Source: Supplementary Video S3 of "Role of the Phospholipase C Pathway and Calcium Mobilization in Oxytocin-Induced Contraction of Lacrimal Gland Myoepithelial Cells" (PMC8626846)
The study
The authors isolate myoepithelial cells, which surround the secretory acini and ducts of the tear gland, from lacrimal glands of alpha-smooth muscle actin-GFP mice, grow them in culture, and test how they respond to the hormone oxytocin and whether phospholipase C and calcium signalling are involved.

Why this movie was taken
It is an example from the oxytocin assay on isolated cells. Passage 2 or 3 cells were plated at very low density in 24-well plates so that individual borders could be seen. A single cell is filmed in one greyscale panel on an inverted light microscope with a digital camera; there is no fluorescence, so the GFP is not seen. Oxytocin (10^-7 M) was added, and the recording covers 20 min after addition. No clock, scale bar or labels are visible in the frames supplied; the frame interval is not stated.

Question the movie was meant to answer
Does the outline, size or attachment of a single cultured myoepithelial cell change during 20 min with oxytocin, and if so, when and where on the cell?

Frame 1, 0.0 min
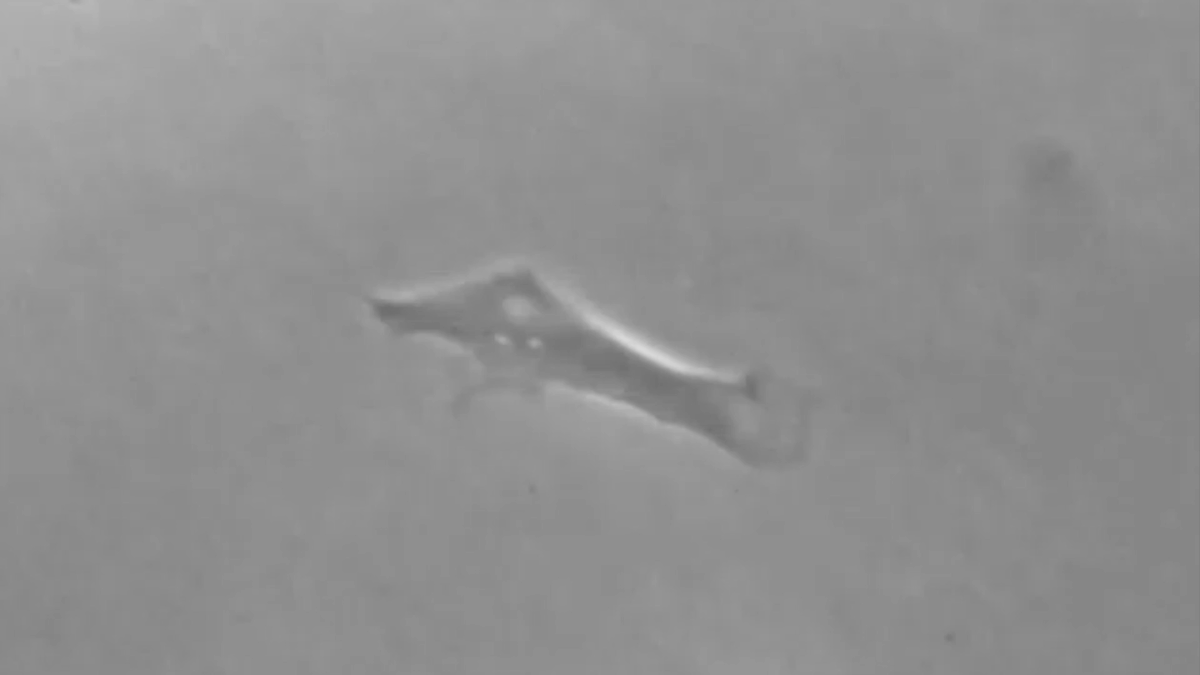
This lone lacrimal myoepithelial cell is spread and anchored to the plastic, and it appears to be under resting tension. In the gland, such cells wrap the acini and ducts and squeeze them to help expel tears, using smooth-muscle-type actin (the alpha-SMA that drives the GFP used to isolate them) and myosin. In other myoepithelia, such as the mammary gland, oxytocin binds a Gq-coupled receptor. Phospholipase C then makes IP3, stored calcium is released, and calmodulin activates myosin light-chain kinase so that myosin pulls on actin. The experiment asks whether 10^-7 M oxytocin makes this cell shorten, narrow or lose its hold; calcium and myosin activity are not visible here.

At the start of the recording the cell is elongated, drawn to a narrow tip at one end and fanning into a thin, pale lamella at the other. A second thin sheet with a fine process reaches out from the flank nearer the narrow tip. The smoothly concave opposite flank, strung between corners, suggests contractile bundles pulling between adhesions. Its bright rim indicates a thicker body than the faint lamellae. The pale rounded inclusions are probably vacuoles or vesicles, though the largest could be part of the nucleus. With no neighbours, any retraction should show directly at these edges.

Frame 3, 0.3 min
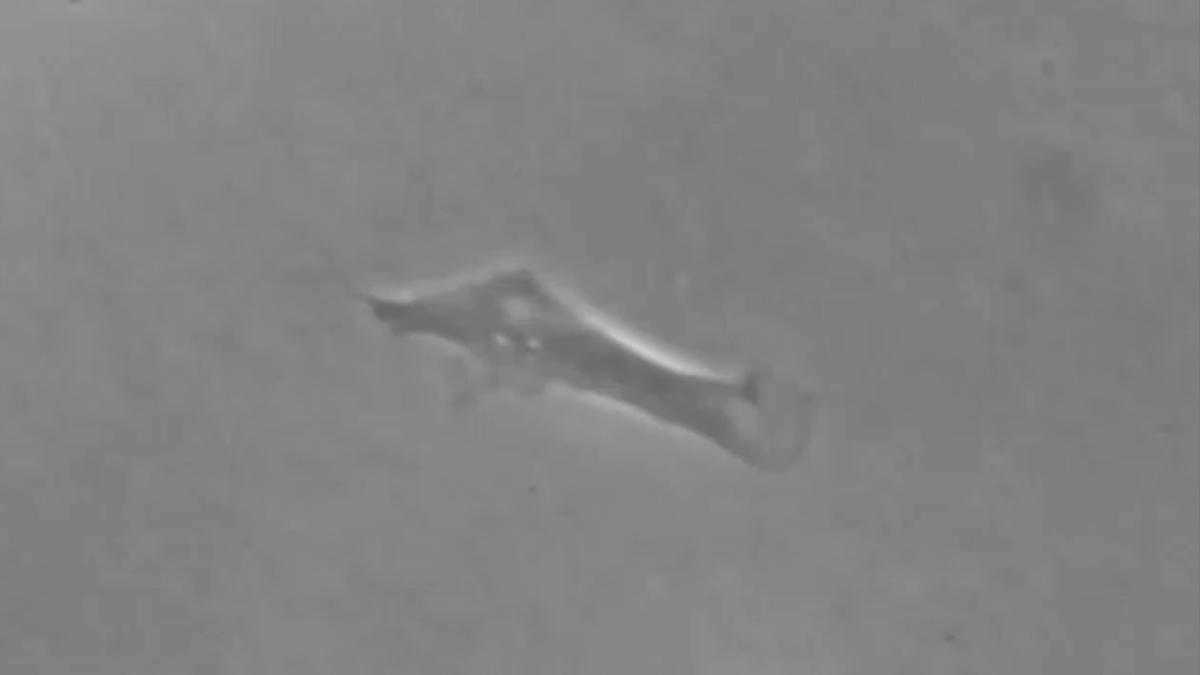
The cell holds its shape and its grip over these first seconds. Both ends, the concave flank and its corners stay in place, so the myoepithelial cell has not measurably shortened, narrowed or let go of the plastic. Only the thinnest margins differ: the side sheet's smooth, arched process now looks more ragged, the narrow tip shows a slightly clearer fine point, and the broad lamella's rim is marginally more distinct. These may be ordinary actin-driven remodelling, but a brief glare swept the field in between, possibly as the hormone was pipetted in, and a small focus or contrast shift could produce the same differences.

Stillness now does not argue against signalling. In other oxytocin-responsive cells, calcium can rise within seconds, but myosin must then be phosphorylated and build enough force to overcome the adhesions before the outline moves. At this point the adhesions are still resisting whatever tension the cell generates.

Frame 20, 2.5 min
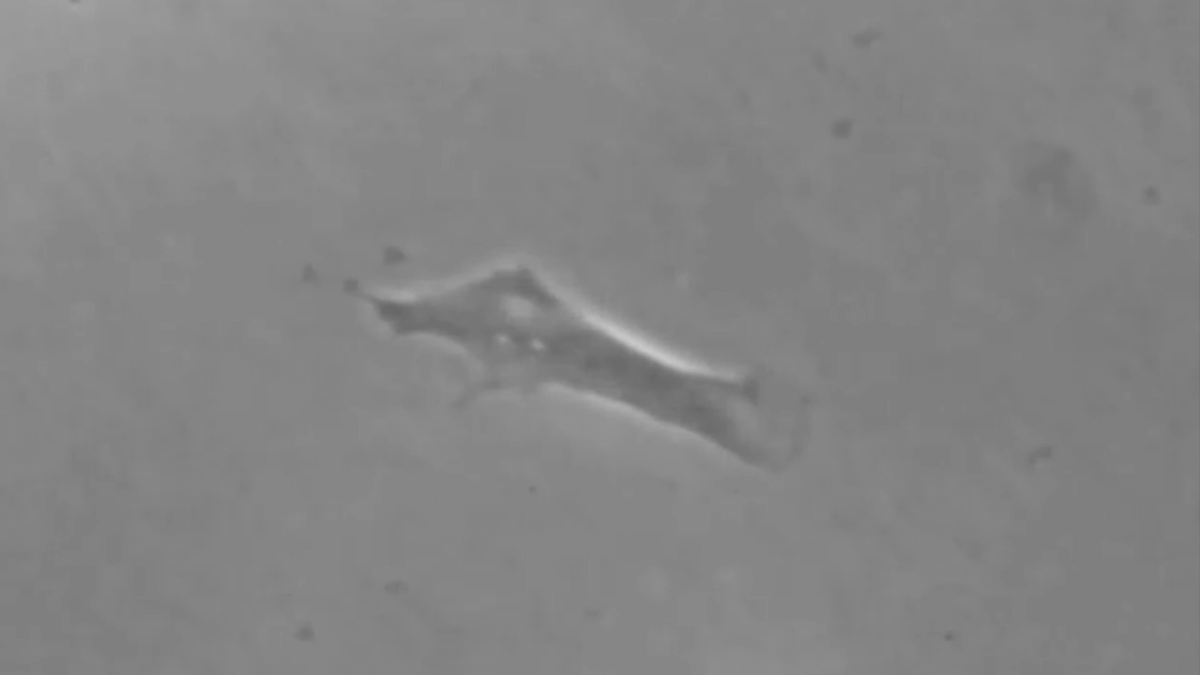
The myoepithelial cell is still holding its length and grip at 2.5 min, but its thinnest margins may be starting to draw in. The broad lamella has become fainter, with its rim slightly nearer the body. The narrow tip also sits marginally further in, so any shortening is a few percent at most and close to what can be measured. The side sheet has thinned around a single arched process that stays anchored at its far end. The thick body, the concave flank and its corners have not moved.

If the hormone is acting, rising actomyosin tension would probably show first in these weakly attached lamellae, while the stronger adhesions resist it. Ordinary lamella turnover or a slight focus change could look the same. The specks near the narrow tip drift in through the medium, so they are not fragments left by a retracting cell. A general contraction is not yet visible.

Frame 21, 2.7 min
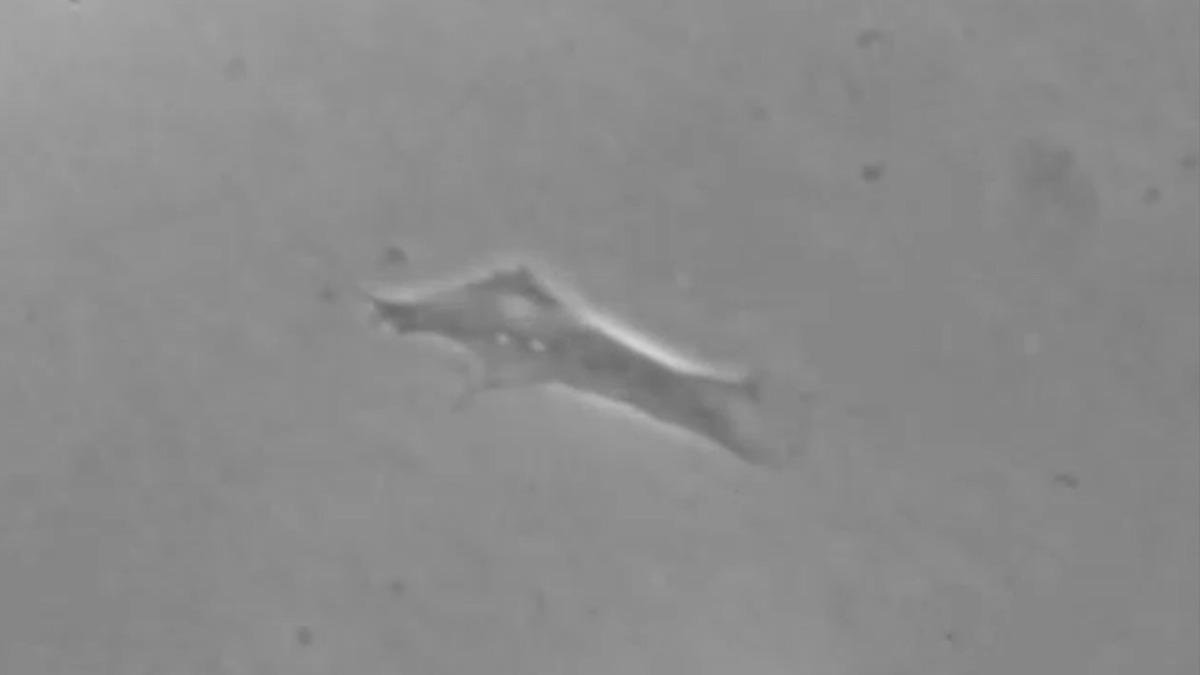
The myoepithelial cell has not contracted over these roughly 8 seconds. Its thick body, concave flank, main corners and narrow tip keep their positions, so its stronger adhesions still balance whatever tension it generates.

Only the thin margins look different. The broad lamella's curved rim has almost faded from view, while the two corners that frame it stay put. The sheet may be thinning or starting to withdraw, but no clearly displaced edge is visible, and a slight focus shift could hide so thin a layer. On the side sheet, a smooth concave edge now runs from near the narrow tip to the anchored process. Membrane therefore still spans this gap, and the thinning I described at 2.5 min was probably at least partly a matter of contrast. A tiny bright bump beside the narrow tip could be a small ruffle, or debris.

If oxytocin is already raising calcium and activating myosin, that has not yet become measurable shortening.

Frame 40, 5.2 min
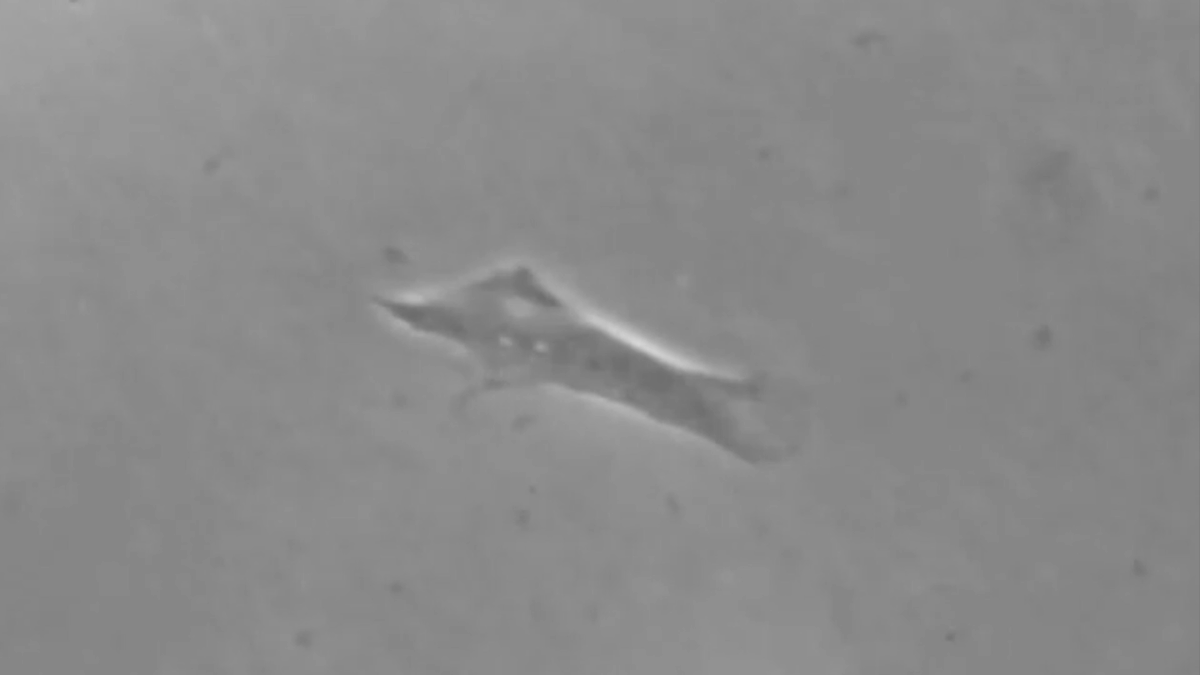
The myoepithelial cell is starting to give up ground at its narrow end, without a clear loss of overall length. The lower point of the frayed, two-pointed margin slides back gradually from about 3 min and is gone by about 5 min, leaving a single sharp tip. The spread area of the taper falls by about a third, while the outermost point itself creeps in by only 1-2% of the cell's length. The cell has probably released a side contact there and concentrated its pull on the remaining tip adhesion. This could be the first sign of rising oxytocin-driven tension, but local actin turnover could do the same.

At the broad end, the thin lamella still spans the two corners, and its curved rim is clear again. Its earlier fading was therefore probably contrast or a brief thinning, not the start of withdrawal. The lower corner now looks blunter and merges into this rim, perhaps as its pointed attachment relaxes.

The arched side process stays anchored, and the thick body and concave flank hold their positions. Any hormone-driven tension has still not overcome the main adhesions.

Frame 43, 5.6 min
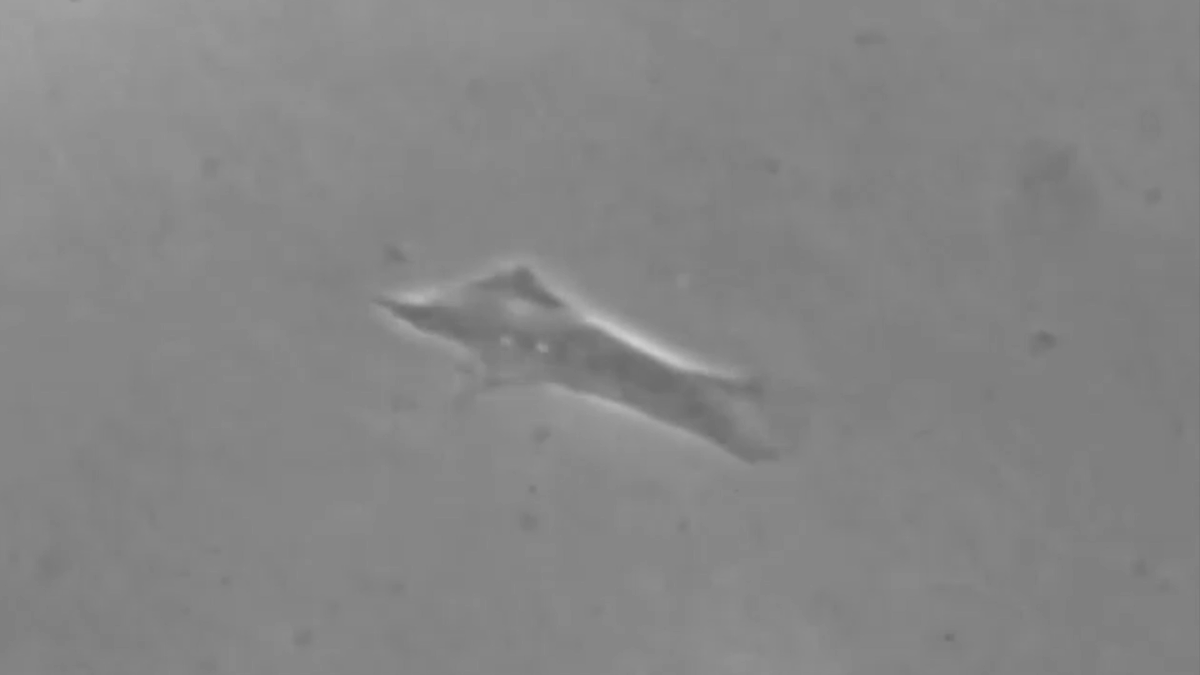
The myoepithelial cell keeps its length and main grip over these roughly 25 seconds, but its narrow end goes on thinning. The dense cytoplasm of the taper backs away from the tip by about 1% of the cell's length, leaving the outermost point in place as a finer thread. The peaked corner, the concave flank and the thick body hold position, and the vesicle-like inclusions keep their spacing, so the cell body is not being compressed. More than five minutes into the recording, any tension raised by oxytocin is still balanced by the main adhesions.

At the broad end only the thin margin differs. The lamella's curved rim, still faintly visible until the last few seconds, is now almost lost, and the lower corner beside it again ends in a short point. That corner's blunt look at 5.2 min was therefore probably the lamella merging with it, not its attachment relaxing. The arched side process is also fainter toward its far end. Because both thin regions fade together without an edge moving inward, a slight contrast change is more likely than withdrawal, although thinning of the lamella remains possible.

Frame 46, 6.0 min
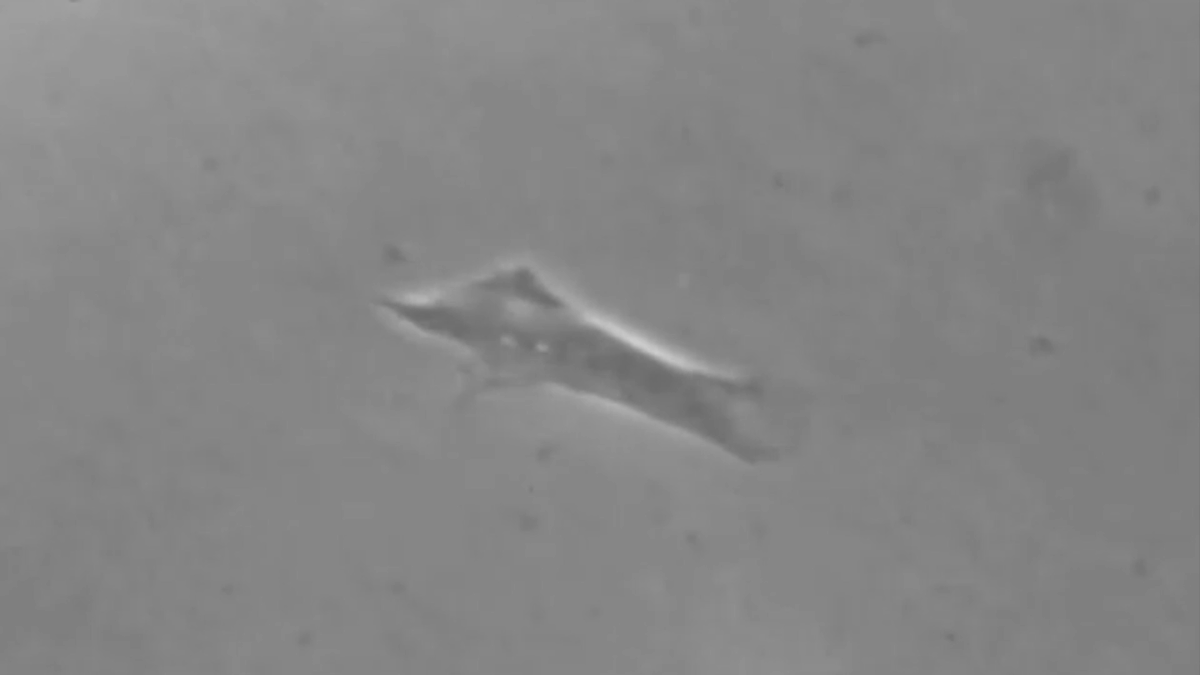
The myoepithelial cell keeps its hold over these roughly 25 seconds, but the taper at its narrow end is still narrowing. The dense cytoplasm there retreats another 1% or so of the cell's length, and the taper loses several percent of its spread area, so the tip is held by a progressively thinner strand. The peaked corner, concave flank and both corners of the broad end stay in place, and the vesicle-like inclusions keep their spacing, so the main body is neither shortening nor narrowing.

The broad lamella's curved rim, nearly lost at 5.6 min, is faintly visible again in about its earlier position, still bridging the two corners. This favours a contrast change over the thinning I left open in the last note, and shows that the sheet has not withdrawn. The arched side process also still reaches its outer contact.

The slow, one-sided retreat means the narrow end is losing adhesive area before the rest of the cell moves. Rising tension would do this, but so would local turnover of contacts; the outline alone cannot separate the two.

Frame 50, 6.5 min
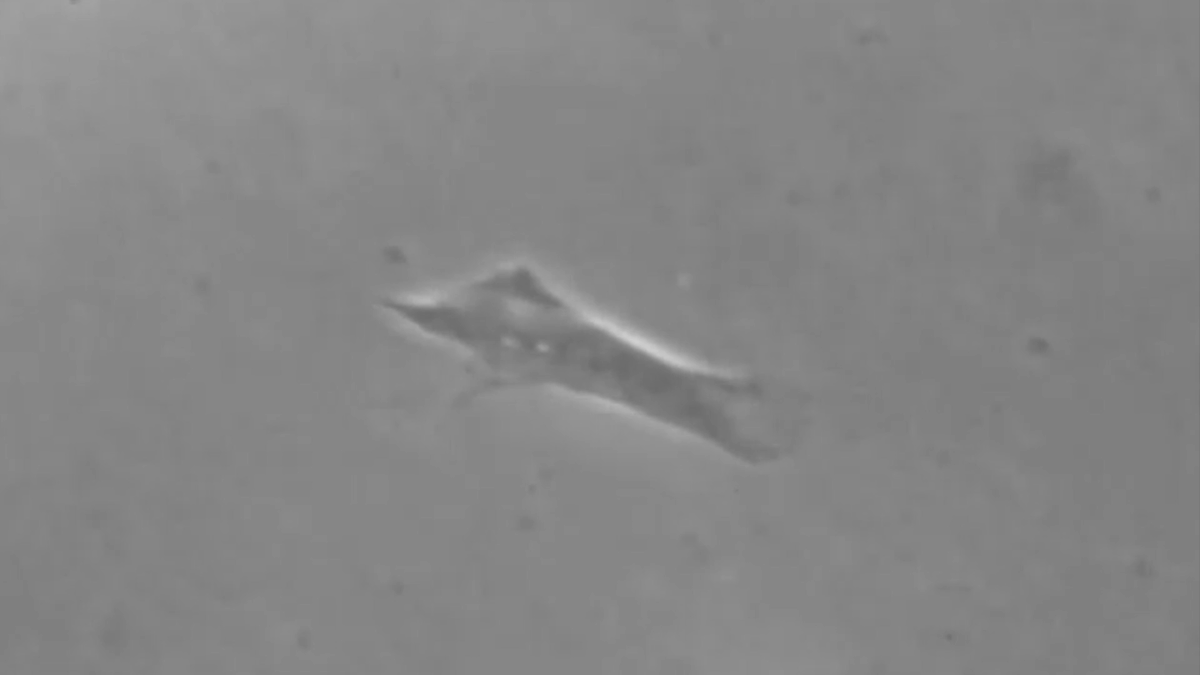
The myoepithelial cell has still not let go, but its narrow end is now anchored by little more than a thread. Over these roughly 30 seconds the taper loses about another tenth of its spread area, its dense cytoplasm draws back by about 1% of the cell's length, and the fine tip itself creeps inward very slightly. The peaked corner, concave flank and vesicle-like inclusions keep their positions, and the arched side process still reaches its outer contact.

The broad lamella is somewhat easier to see at 6.5 min. It spreads a little beyond the two corners, and the lower corner again blends into its rim, much as at 5.2 min. This edge has now faded and returned more than once without the corners moving. That fits small, reversible changes in a very thin sheet, perhaps slight ruffling or actin turnover, or simply shifts in contrast.

If oxytocin has raised myosin activity by now, most of the force is still borne by the adhesions, and only the narrow end is yielding. With less contact area there, the same pull would load each remaining adhesion more heavily.

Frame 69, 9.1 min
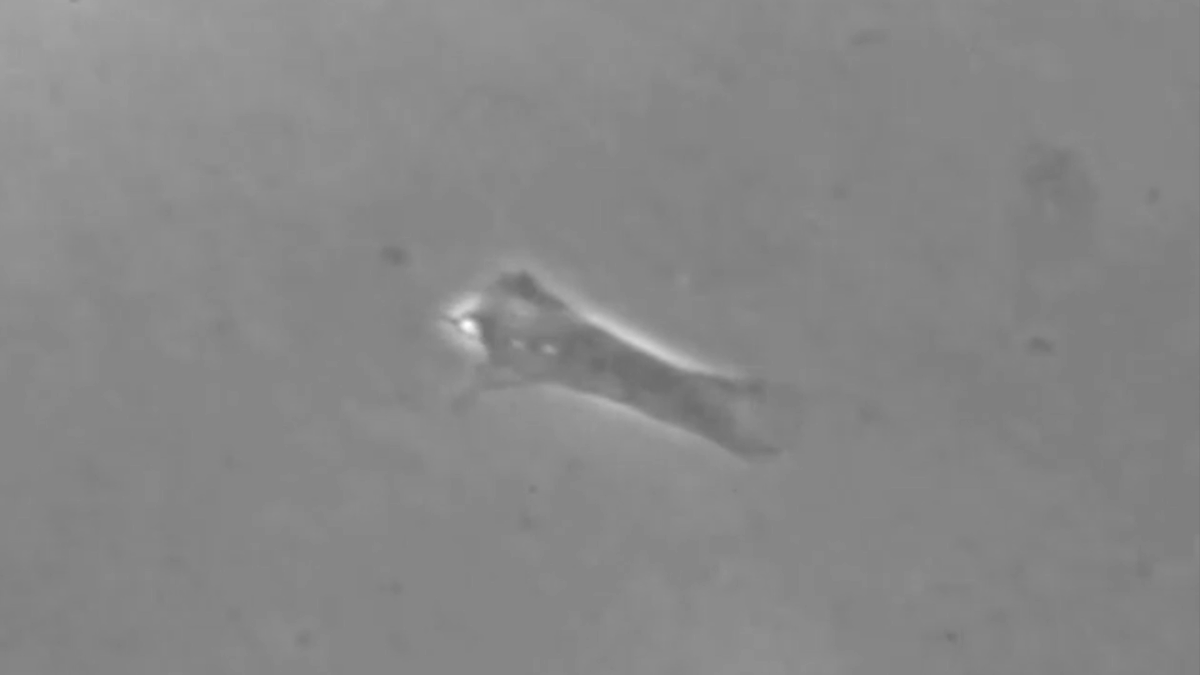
The myoepithelial cell has now lost its hold at the narrow end, its first large shortening. The thinned tip only creeps until about 7.3 min, then pulls in fastest over roughly the next minute, at up to about 10% of the cell's length per minute, and slows, taking about 15% off the length by 9.1 min. As it withdraws, the taper collapses into a blunt, strongly refractile bulge with a fine point still projecting, as if cytoplasm and membrane are piling up where the cell has thickened or blebbed.

Tension has probably exceeded what this adhesion could bear, or the adhesion has been disassembled. The steady thinning that came first suggests weakening rather than a sudden snap. The peaked corner, concave flank, side process and broad-end corners still hold, and the nearby inclusions shift only about 2% of the cell's length toward the broad end, so shortening is local, not uniform. Oxytocin-driven myosin activity would fit, with a delay of several minutes. Tail retraction in a crawling cell could look similar, but the broad lamella does not advance. Without an untreated cell, the cause stays open.

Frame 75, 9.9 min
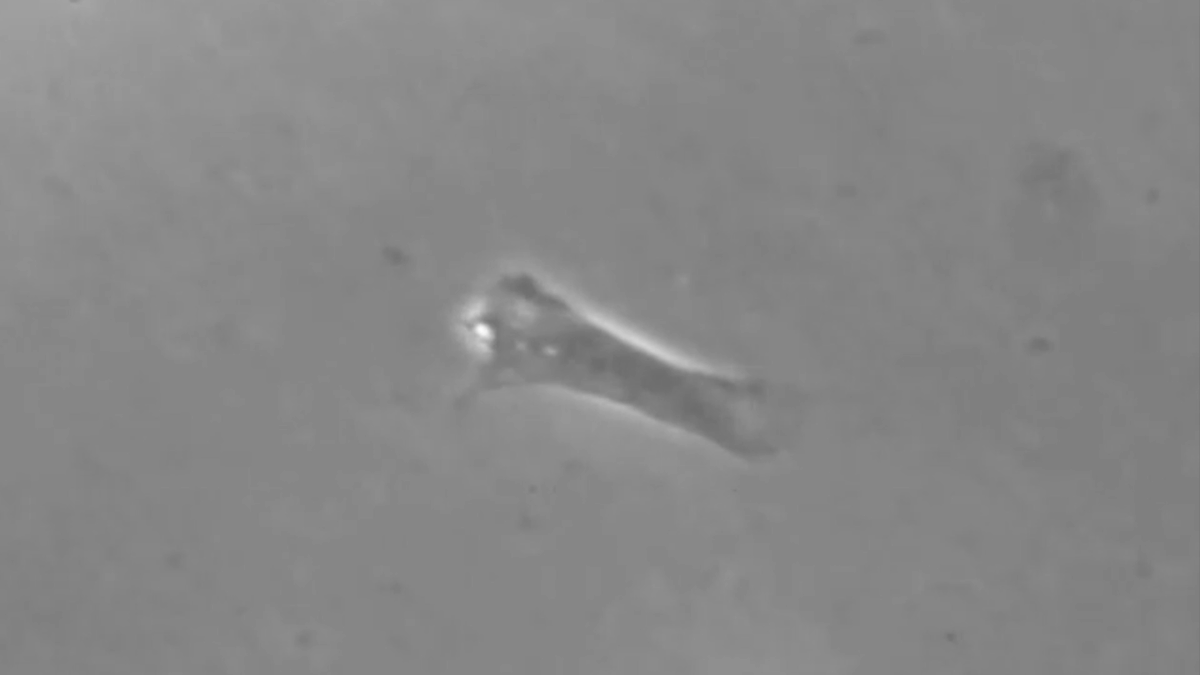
The myoepithelial cell keeps drawing in its freed narrow end, losing roughly another 3% of its length in under a minute. The pull is gradual, without a second sudden release. The fine point shortens into the refractile bulge, which moves toward the body and becomes more compact and lumpy. Membrane and cortex left over from the lost taper are probably being folded or taken in there.

The bulge closes on the vesicle-like inclusions, which barely move, so the shortening is still concentrated in the narrow end. The peaked corner, concave flank and broad-end corners hold, and the side process, though faint, still reaches its outer contact. With the tip anchor gone, these remaining adhesions probably bear the load.

Continued slow shortening suggests sustained actomyosin contraction rather than elastic recoil alone, which would usually fade soon after release. Slow viscous recoil remains possible, and neither reading proves that oxytocin is the cause.

